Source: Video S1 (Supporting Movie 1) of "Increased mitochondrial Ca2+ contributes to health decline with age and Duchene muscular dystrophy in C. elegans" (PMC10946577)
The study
The authors image mitochondria and calcium in the body wall muscle of living C. elegans of different adult ages and in a muscular dystrophy model, and test what the mitochondrial calcium uniporter MCU-1 does there.

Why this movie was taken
It accompanies the still images of mitochondria at different ages by following the same muscle region over time. It shows body wall muscle of an immobilised wild-type worm at day 10 of adulthood. Two markers are expressed in muscle: mitochondria-targeted GFP (mtGFP, green), which marks mitochondria, and mito-LAR-GECO1.2 (mtGECO, red), a mitochondria-targeted calcium indicator, brighter when calcium rises. The panels are not labelled by channel: the left appears to be the green and red overlay, the right red alone. Time-lapse confocal, one image per minute for 20 min, clock at top left of each panel; many file frames are duplicates. Scale bar 5 µm.

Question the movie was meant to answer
How do the shape, position and overlap of the mtGFP and mtGECO signals behave over 20 min in aged muscle?

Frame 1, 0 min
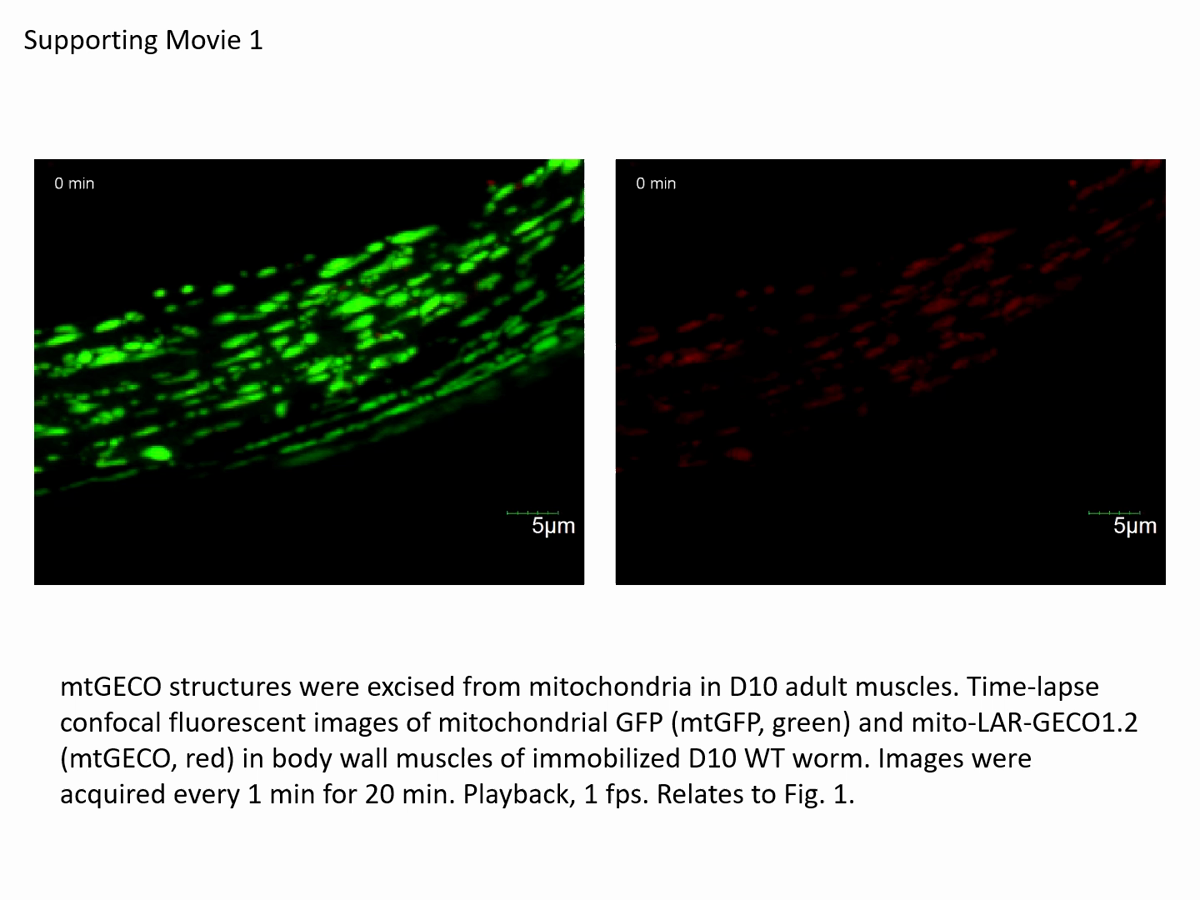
The body wall muscle of the worm is obliquely striated, and its mitochondria sit alongside the contractile lattice, supplying ATP and taking up some of the calcium released at each contraction. Calcium enters the matrix through the uniporter MCU-1, driven by the inner-membrane potential. Moderate uptake supports respiration, whereas overload can swell and damage the organelle. In young adult muscle, mitochondria are known to form long tubules that fuse and divide; with age they tend to fragment. Here mtGFP reports where the mitochondria are and mtGECO reports their matrix calcium, so the movie can test whether the two stay together.

At day 10 this muscle's network is already largely broken up. Most mitochondria are separate ovals, roughly 1–4 µm long, with smaller dots between them and one swollen, rounded body, yet they still line up in rows along the fibre axis. Longer threads persist along one margin. mtGECO is weak but mostly follows the mtGFP bodies, suggesting low matrix calcium, although low indicator expression would look the same. The marginal threads show almost none. A few small puncta, including some at the upper muscle edge, have mtGECO with little mtGFP; they could be separated mitochondrial material, but one frame cannot show their origin.

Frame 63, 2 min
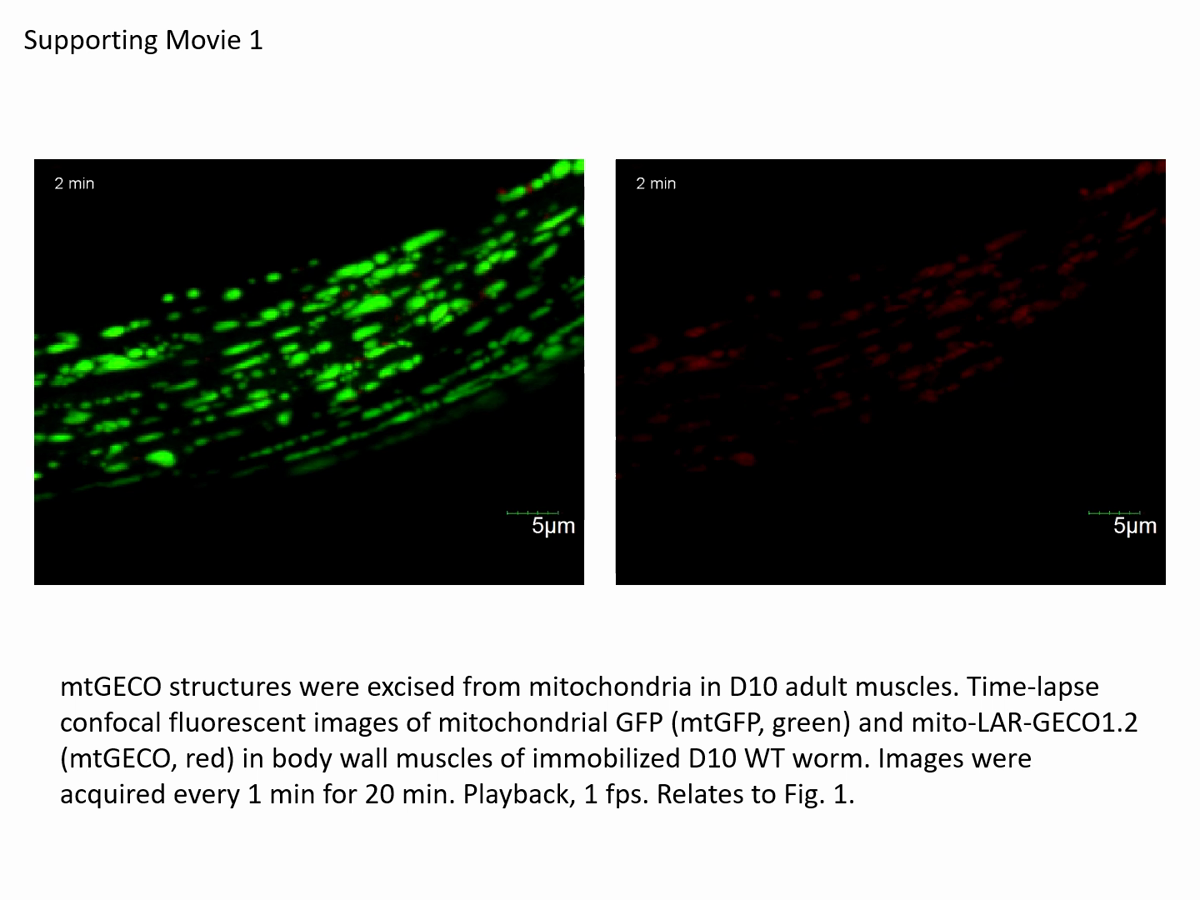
The last mitochondrial threads in this muscle are breaking into beads, gradually rather than all at once. Along the lower margin some threads were already beaded at the start; over these two minutes their narrow necks deepen slightly and a few smooth stretches begin to show constrictions. At the upper muscle edge a thread lying against the chain disappears, leaving two separate beads beyond a still elongated oval. The rows keep their order along the fibre, so the organelles seem to be changing shape in place rather than travelling. Pearling, in which a tubule constricts at intervals while its membrane may stay continuous, could do this, as could DRP-1-driven fission. The muscle also shifts by almost 1 µm, so a small focus change may contribute.

mtGECO is already falling inside the mitochondria, by roughly a fifth to a third, while mtGFP in bodies dim enough to compare loses only about a tenth. There is therefore no sign of a sustained calcium surge behind the beading, though one-minute sampling would miss brief transients. A few more puncta with mtGECO but little mtGFP now lie beside and between the central mitochondria. They may be material separating from the organelles, or sites where mtGFP has been lost or quenched; no budding event is resolved.

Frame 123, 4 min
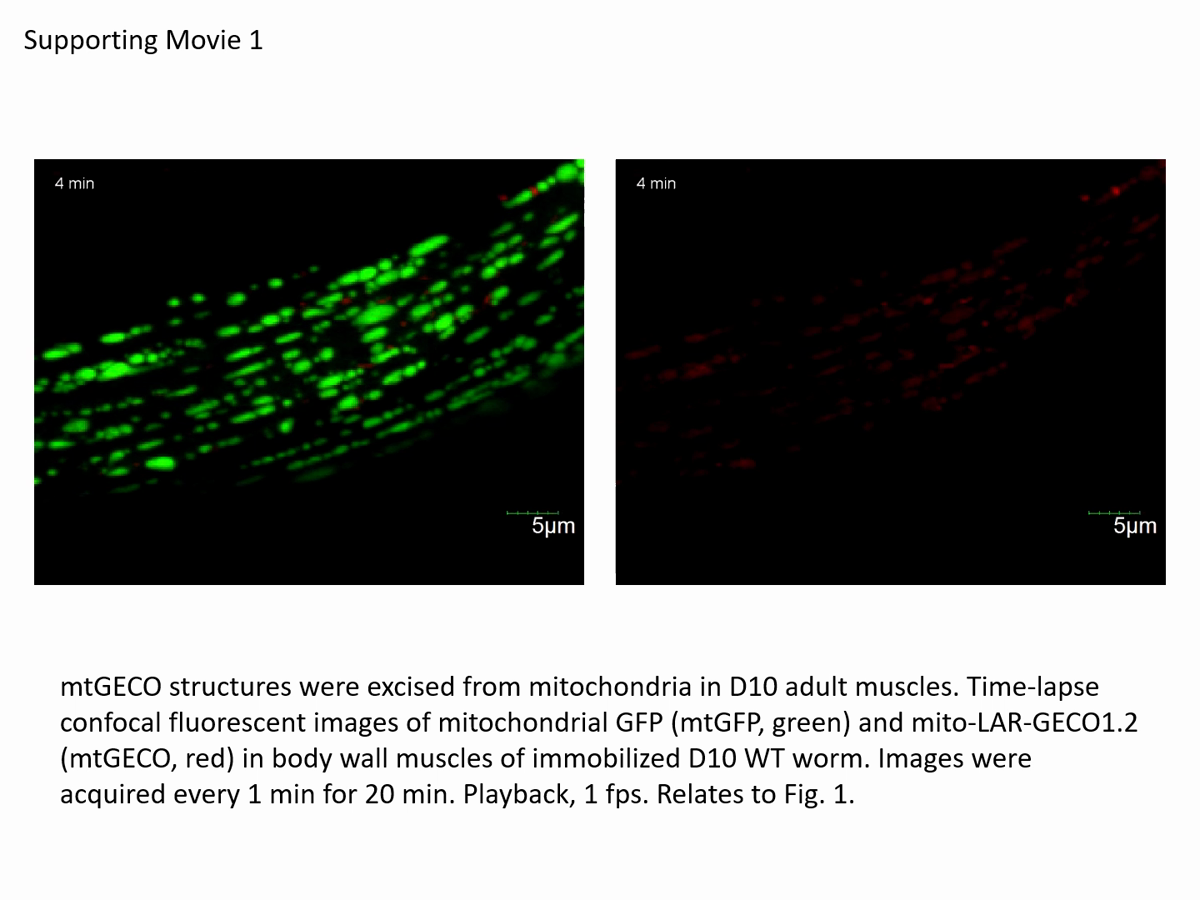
The mtGECO signal is becoming concentrated in small puncta while it weakens in the mitochondria themselves. At the upper muscle edge, the punctum wedged within the chain of round bodies brightens steadily over the two minutes, while the one at the chain's end changes little. Several between the central mitochondria also stand out more, with little mtGFP. Most ovals lose about a fifth of their mtGECO but only a few per cent of their mtGFP. Bleaching, a slight focus change or lower matrix calcium could explain that dimming, but general bleaching cannot make individual puncta brighter.

Calcium, pH or the amount of indicator may be rising in these compartments, or they may be moving into focus; a single-wavelength sensor cannot tell these apart. Sensors of the R-GECO family can also be brightened by blue light (PMC5771076). Because LAR-GECO1.2 half-saturates only near 12 µM calcium (PMC4214425), a real calcium rise would have to be large. The puncta's position is compatible with shedding of mitochondrial material, as the caption states. Beside the chain-end punctum the oval still tapers into a thin mtGFP tail pointing at it, but no neck or detachment is seen.

The rows hold their order as the muscle drifts. Beading along the lower margin deepens further, though some threads there also fade, probably partly through focus.

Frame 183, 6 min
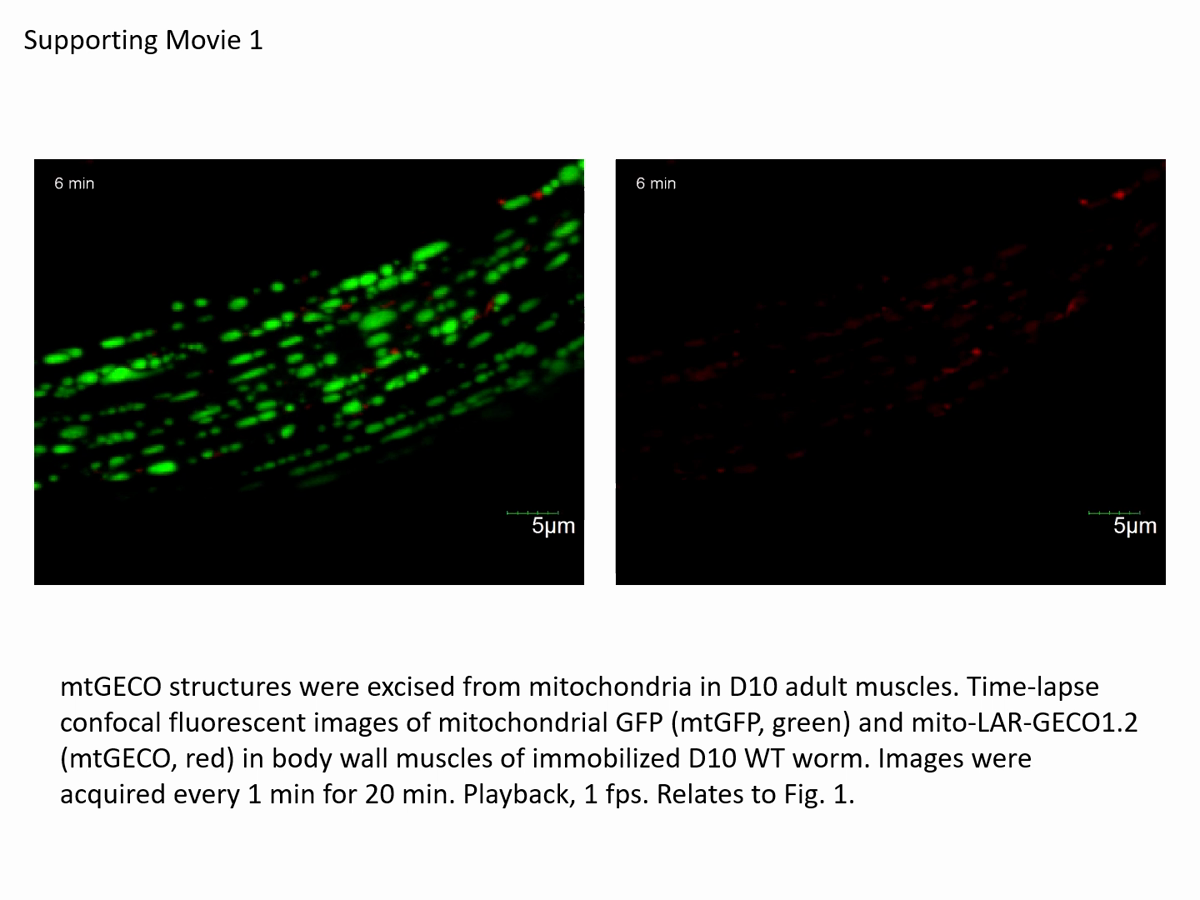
The aged mitochondria are losing mtGECO while puncta beside them gain it, so the two markers are separating further. At the upper muscle edge, the punctum at the end of the bead chain brightens by about a third, and the one wedged between its beads stays bright. Another, beside the central column of ovals, doubles. Away from the column, an mtGECO streak lengthens to over 1 µm along the flank of an oval, and a shorter elongated structure lies close to the column itself. The large bright mitochondrion near the lower margin loses about half of its mtGECO while its mtGFP stays at the top of the display range, and a faint punctum now sits next to it.

This placement fits indicator-containing material being extruded, but the gain is far too small to account for the loss: since the start, mitochondrial mtGECO has fallen roughly ten times more than the mtGFP-poor puncta have gained. Most of the signal therefore fades rather than moving into puncta. The puncta may instead be lysosomes or other degradative compartments: in neurons, sensors of the R-GECO family, to which this one belongs, form bright but non-functional lysosomal puncta (PMC5771076), and acid quenches GFP. That would make their brightness a poor measure of matrix calcium. The oval beside the chain-end punctum has drawn in its thin mtGFP tail, while the rows keep their order, with no clear division.

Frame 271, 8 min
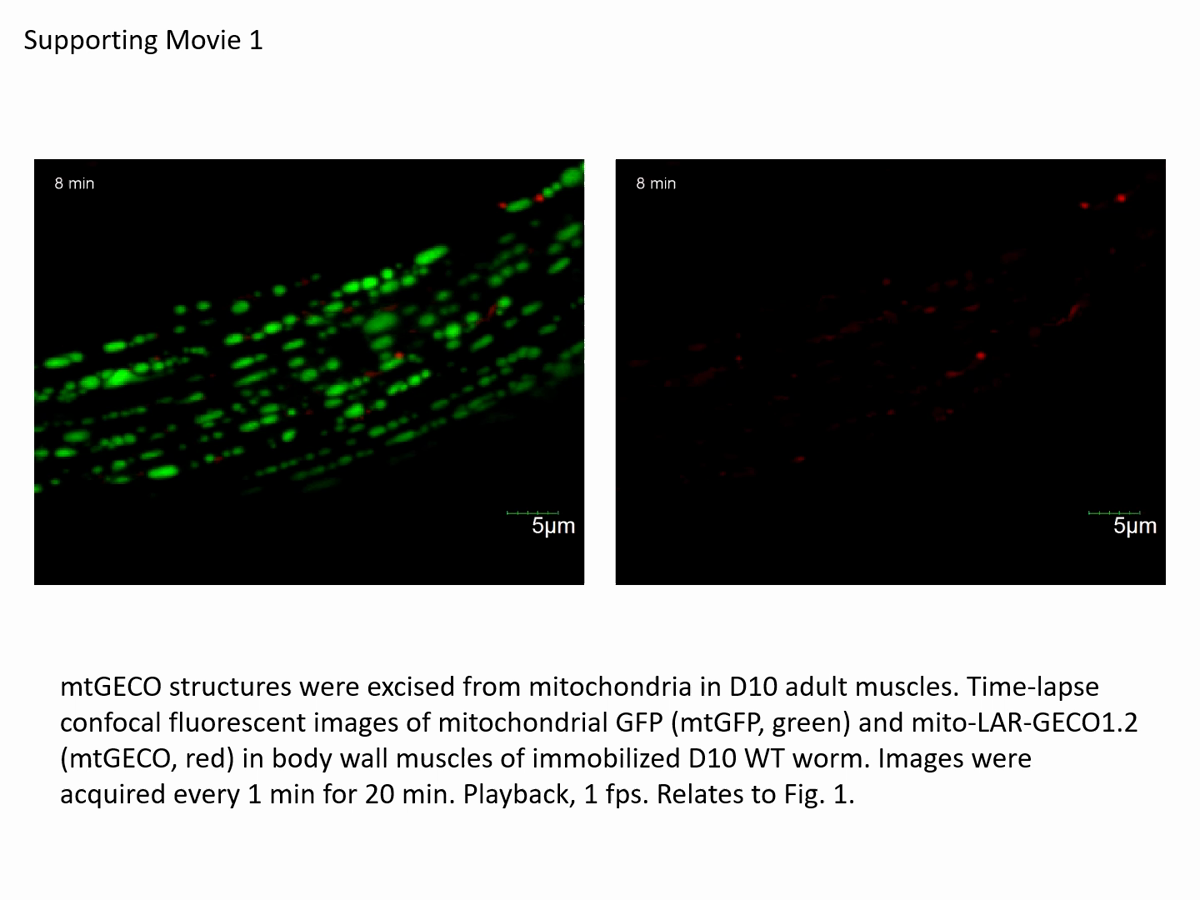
The mtGECO puncta are behaving as compartments separate from the mitochondria beside them. As mtGECO fades further in most ovals, the punctum beside the central column brightens and becomes compact. At the upper muscle edge, the punctum wedged between beads changes from elongated to round, while the one at the chain's end stays bright. They shift with the muscle and stay against the same mitochondria, so no outward travel or detachment is seen.

In other cells, matrix proteins spread through a connected mitochondrion within seconds. These puncta have lacked mtGFP for minutes, so they are probably sealed off from the neighbouring matrix, or acidic enough to quench GFP. Rounding would suit a recently closed vesicle, but small focus changes could also alter the outline.

The elongated mtGECO structure persists on its oval's flank without resolving into a bud. The mtGFP rows keep their order, and their dimming toward the lower margin is probably mostly focus, so fragmentation has not clearly advanced.

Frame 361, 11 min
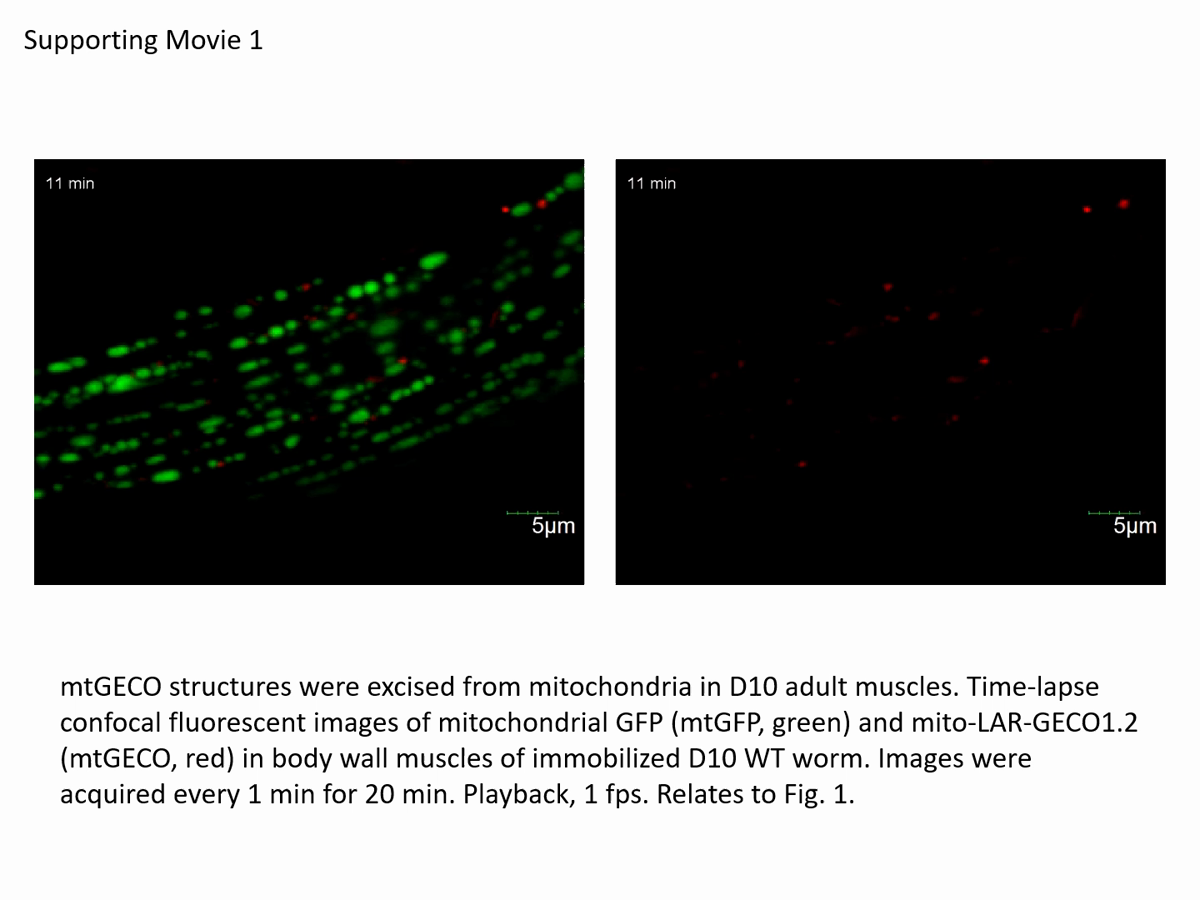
The aged mitochondria go on rounding up, and the mtGECO puncta now follow separate courses. At the upper muscle edge, the oval beside the chain-end punctum shortens from about 2.3 to 1.8 µm, leaving a slightly wider gap, while that punctum brightens by about half. This could look like separation of mitochondrial material, but the punctum stays about 1.5 µm from the oval's centre, so the gap comes from the oval changing shape, and no pinching neck is resolved. Other ovals become rounder only slightly more in this interval, continuing a change under way since the start, perhaps through swelling or loss of membrane tension, while their rows keep their order.

mtGECO has nearly vanished from most mitochondria. A punctum along the upper row doubles in brightness, whereas the one beside the central column peaks near 9 min and then dims, and the streak on its oval's flank fades without forming a bud. Such opposite changes argue against one muscle-wide calcium rise; local calcium, pH or depth could differ between compartments. mtGFP also dims by about a quarter, more in the large blurred body of the central column, so focus or bleaching probably contributes to the losses.

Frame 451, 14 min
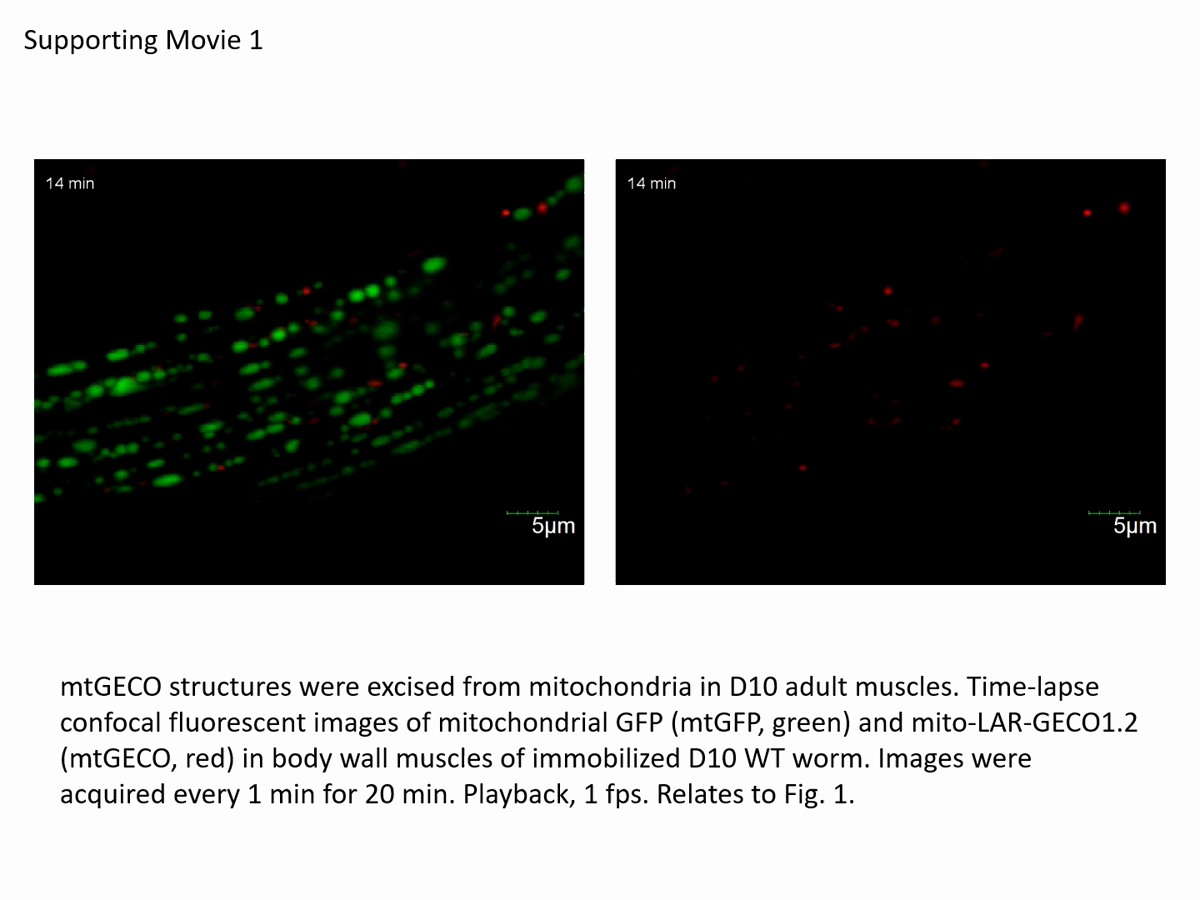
The mtGECO compartments now look long-lived and stationary, while their signal rises and falls individually. At the upper muscle edge, the chain-end punctum stays bright and at the same distance from the centre of its shrinking oval, so there is no transport away. The punctum along the upper row brightens further as the one beside the central column keeps dimming. Two elongated mtGECO structures recover: the one close to the column nearly doubles by 13 min and holds it, and the streak on the flank of its oval fades until 12 min, then regains its signal by 14 min while shortening and thickening. Their earlier fading was therefore not permanent loss.

Faint mtGECO spots also appear or strengthen between the upper central mitochondria. Bleaching cannot produce such recovery; a small focal shift or local changes in calcium or pH could. Most mtGFP ovals show almost no mtGECO.

Along the lower margin, the bead rows keep their number of beads and the depth of the necks between them, so the beading persists without either reversing or advancing. No budding neck or clear division appears.

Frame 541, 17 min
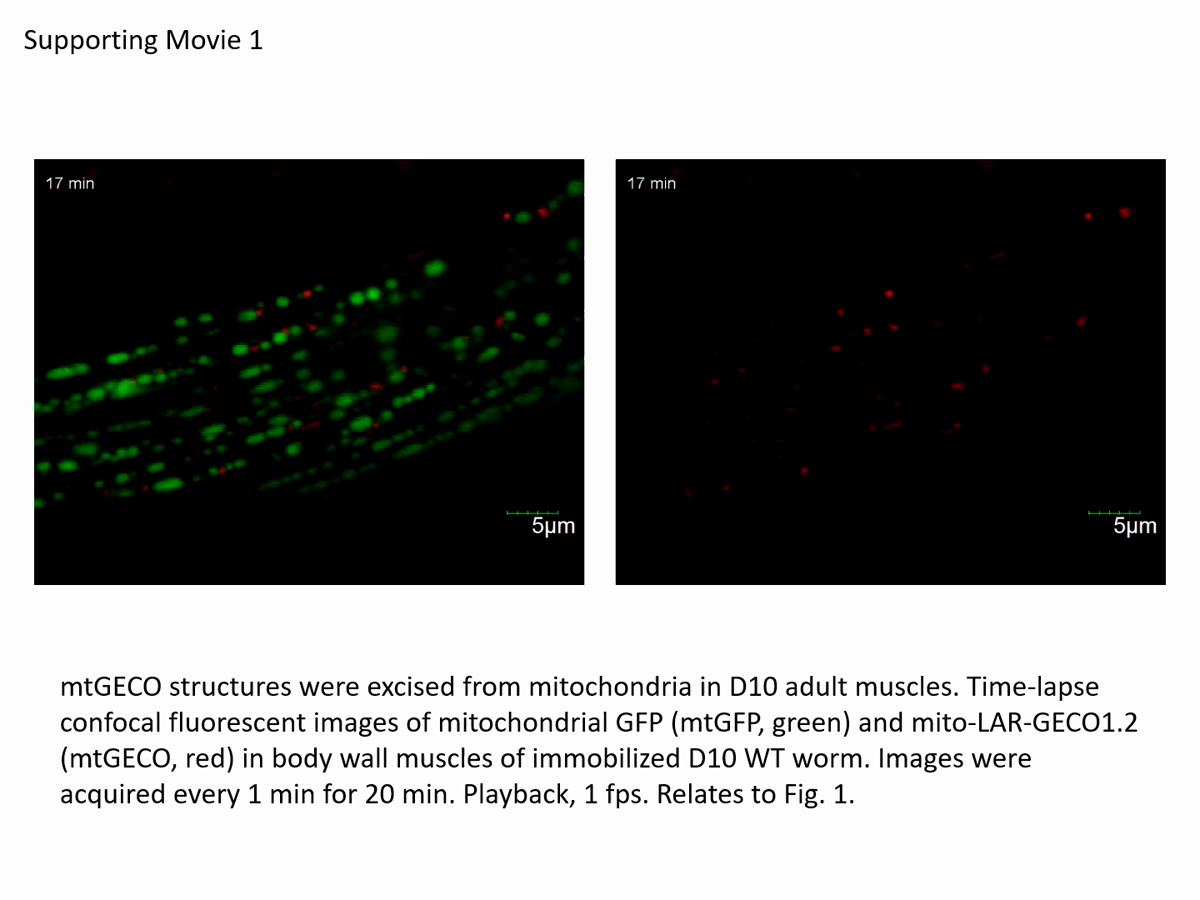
The mtGECO compartments are changing shape in place, some rounding up while one grows thread-like. The streak on the flank of its oval, about 1.2 µm long at 14 min, condenses by 16–17 min into a compact body under 1 µm that still touches the oval. Among the upper central mitochondria, a smear around one oval resolves into a punctum, and other faint marks nearby become distinct spots. Rounding fits a membrane compartment losing tension or sealing off, and the flank body is the closest this muscle has come to forming a bud, but its mtGECO was already separate before it rounded, and a depth change could produce a similar outline.

Lower among the central rows, faint mtGECO spots now read as one thin thread along the fibre, nearly 2 µm long, with little matching mtGFP. It could be a fine mitochondrial extension, or a degradative compartment, since worm lysosomes can be tubular, at least in the gut (PMC10501908).

The chain-end punctum and its neighbour at the upper muscle edge lose about a quarter of their signal, and the elongated structure near the central column dims slightly. Such unequal changes again speak against a muscle-wide calcium rise. Faint signal in the mtGECO channel outside the muscle strengthens, so the focal plane is probably shifting. The mtGFP ovals keep their order, with no clear division, and the puncta move with the muscle without travelling away.

